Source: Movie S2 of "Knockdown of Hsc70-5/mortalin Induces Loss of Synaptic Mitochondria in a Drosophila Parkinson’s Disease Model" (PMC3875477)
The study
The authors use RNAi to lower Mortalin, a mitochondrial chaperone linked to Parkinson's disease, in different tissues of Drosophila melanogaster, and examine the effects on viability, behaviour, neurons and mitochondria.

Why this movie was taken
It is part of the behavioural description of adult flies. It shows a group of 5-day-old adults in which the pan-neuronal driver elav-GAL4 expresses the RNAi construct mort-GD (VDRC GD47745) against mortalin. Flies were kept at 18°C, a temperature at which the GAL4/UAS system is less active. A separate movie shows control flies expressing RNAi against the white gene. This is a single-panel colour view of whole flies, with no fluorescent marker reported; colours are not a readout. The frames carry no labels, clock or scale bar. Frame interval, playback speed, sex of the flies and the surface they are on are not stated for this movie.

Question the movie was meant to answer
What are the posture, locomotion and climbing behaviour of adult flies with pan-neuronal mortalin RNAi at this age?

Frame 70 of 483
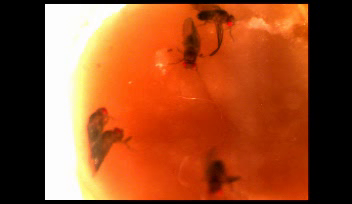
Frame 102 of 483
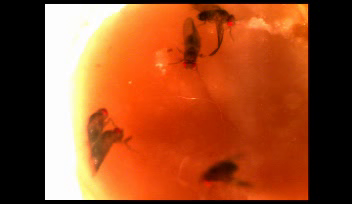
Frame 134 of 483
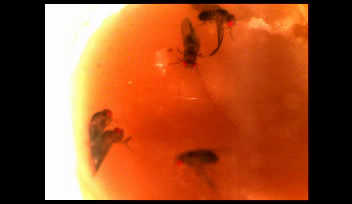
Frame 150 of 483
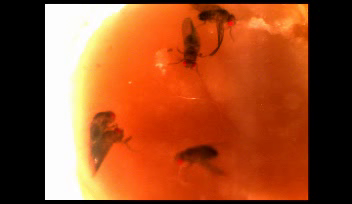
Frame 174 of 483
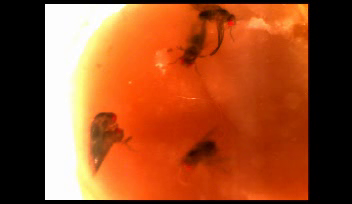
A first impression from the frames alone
Heading swings back and forth with shrinking amplitude around one direction. The notes treat each turn separately. In sequence, the trunk turns from nearly perpendicular (70-77) to facing the left-edge pair (115-134), swings back about 50 degrees (190-229), returns (255-305), swings back about 20 degrees (328-397), overshoots slightly the other way (407-419), then makes smaller reversals (439, 454, 470). The turns look like repeated correction around a preferred heading. Possible causes are poorly damped steering from unequal or delayed leg drive, sensory scanning toward a cue, or alternate loading of weak legs. Damped correction is an inference from one fly.

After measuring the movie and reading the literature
Weak fly turns repeatedly but does not "ring"
One weakened fly really does turn back and forth, with big turns early and small ones later, but its measured heading shows irregular, mostly one-sided turns with pauses, which a steadily fading oscillation does not fit.

What could not be tested comes first: there is no slow-walking control of the same age, no clock and no movable cue. Control flies in Movie S1 could not be followed reliably (longest strict track four pictures). Everything below describes one fly, with one other for comparison.

The first reader saw the lowest mortalin-knockdown fly swing with shrinking amplitude around one direction. The swings are real. The file refreshes about every eighth frame, so it holds about 56 views, and the camera is steady. Body axis and body-to-eye line agree: after an opening 35-degree turn the body swings by 90, 56, 57, 19, 22, 15, 9 and 10 degrees. The decline beats shuffled turns and shuffled swing order, although these tests were picked after seeing the trace.

Shrinkage is seen in one of two measurable knockdown flies. The top fly turns about 110 degrees mostly one way, and fastest at the end.

Ringing around a set point is poorly supported. The two large excursions are to one side (84 and 50 degrees); opposite extremes stay at -1 to -10 degrees. The second excursion starts after a slow drift, jumps, is held for about 48 frames and is then released, as if newly started. Timing is irregular, and from frame 254 the spread does not shrink. A damped cosine fits overall (R2 0.73, better than an exponential, 0.42), but fails late (-1.18, or -1.16 if started at frame 70). The same fit recovers simulated damping. An autoregressive model does prefer complex roots, with almost no implied overshoot.

Some evidence favours a direction. Late on, eye line and body axis lie on average 8 and 11 degrees from the bearing to the two flies at the left edge, and distance to them halves. Earlier, the body axis is 30 to 98 degrees away during both excursions, and the wall fits as well as the pair. Orienting without ringing therefore stays open.

The likeliest account is ordinary: a weak fly with a drooping wing makes irregular reorientation bouts. The weakness as cause is inferred. The oblique view means image angle is an imperfect yaw.

The paper reports near-paralysis, poor walking and climbing and abnormal wings, without heading analysis; "unable to move" is too strong for this fly. The nearest opened paper, PMC6619818, counts repeated body turns in another fly disease model; healthy flies also turn in discrete steps. What remains new is one fly's description.

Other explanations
1. Damped correction about one fixed preferred heading, about 7%. For: shrinking swings, complex AR(2) roots, overall R2 0.73. Against: one-sided, held plateau, irregular timing, failed late fit, flat late spread.
2. Orienting to the left-edge pair or the wall there, without ringing, about 20%, and compatible with the leading reading. For: from frame 254 the eye line is on average 6 deg (absolute 8) and the body axis -11 deg (absolute 11) from the bearing to the pair; the body axis is within 2-12 deg of it at 110-166; distance to the pair falls from 94 to 45 px. Against: body axis 32-98 deg off at 40-102 and 30-47 deg off at 174-230. The wall point that best fits differs by measure (y about 150 for body, 165 for eye), so the pair is not singled out from the wall, light or gravity.
3. Scanning or exploratory turning, about 30%, also compatible with the leading reading; no sensory cue is shown.
4. Passive swivel on a drooped or stuck wing, about 10%. For: one wing hangs below the body in most frames. Against: no common pivot.
5. Chance in a random walk: disfavoured by shuffles, but those are post hoc in one fly.
6. Duplicated frames, drift or cut as the source: rejected. Oblique view and body roll may distort the angle; not excluded.
Percentages overlap and do not sum to 100.

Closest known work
Nearest: PMC6619818 (opened): flies expressing pathogenic SCA3 in all neurons show repeated veering/lurching counted as body turns; alpha-synuclein flies do not. Same: repeated body turns in an impaired fly. Differs: other disease model, walking flies, turn counts. Left as new: only a single-fly description of turning under mortalin knockdown.
PMC4205811 (opened): healthy walking flies make saccadic turns separate from translation, plus many slow rotations. Same: discrete turns. Differs: healthy, 500 frames/s; our refresh cannot resolve saccades.
PMC6754076 (opened): deviation angle from landmarks; gives a proper test of preferred heading.
PMC8526020 (opened): follow-up Hsc70-5 adults; climbing, wing posture, heat paralysis; no turning analysis in passages read.
PMC3875477 (opened): source; weakness and wings, no heading trace.
PMC10354138, PMC13641763 (search abstracts only): ant scanning bouts.

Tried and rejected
Frame duplication, cut and camera drift as causes. High-threshold body mask (115), which breaks up at 184-230. Damped cosine from two start frames and two heading measures, exponential, AR fits, synthetic positive control. Single fixed wing pivot. Pair as a set point held throughout. First control tracking missed refreshes; repeated with finer picture detection, still unreliable. Top-fly swings first judged by eye, then measured. Searches for damped heading or overshoot in walking flies found no match.

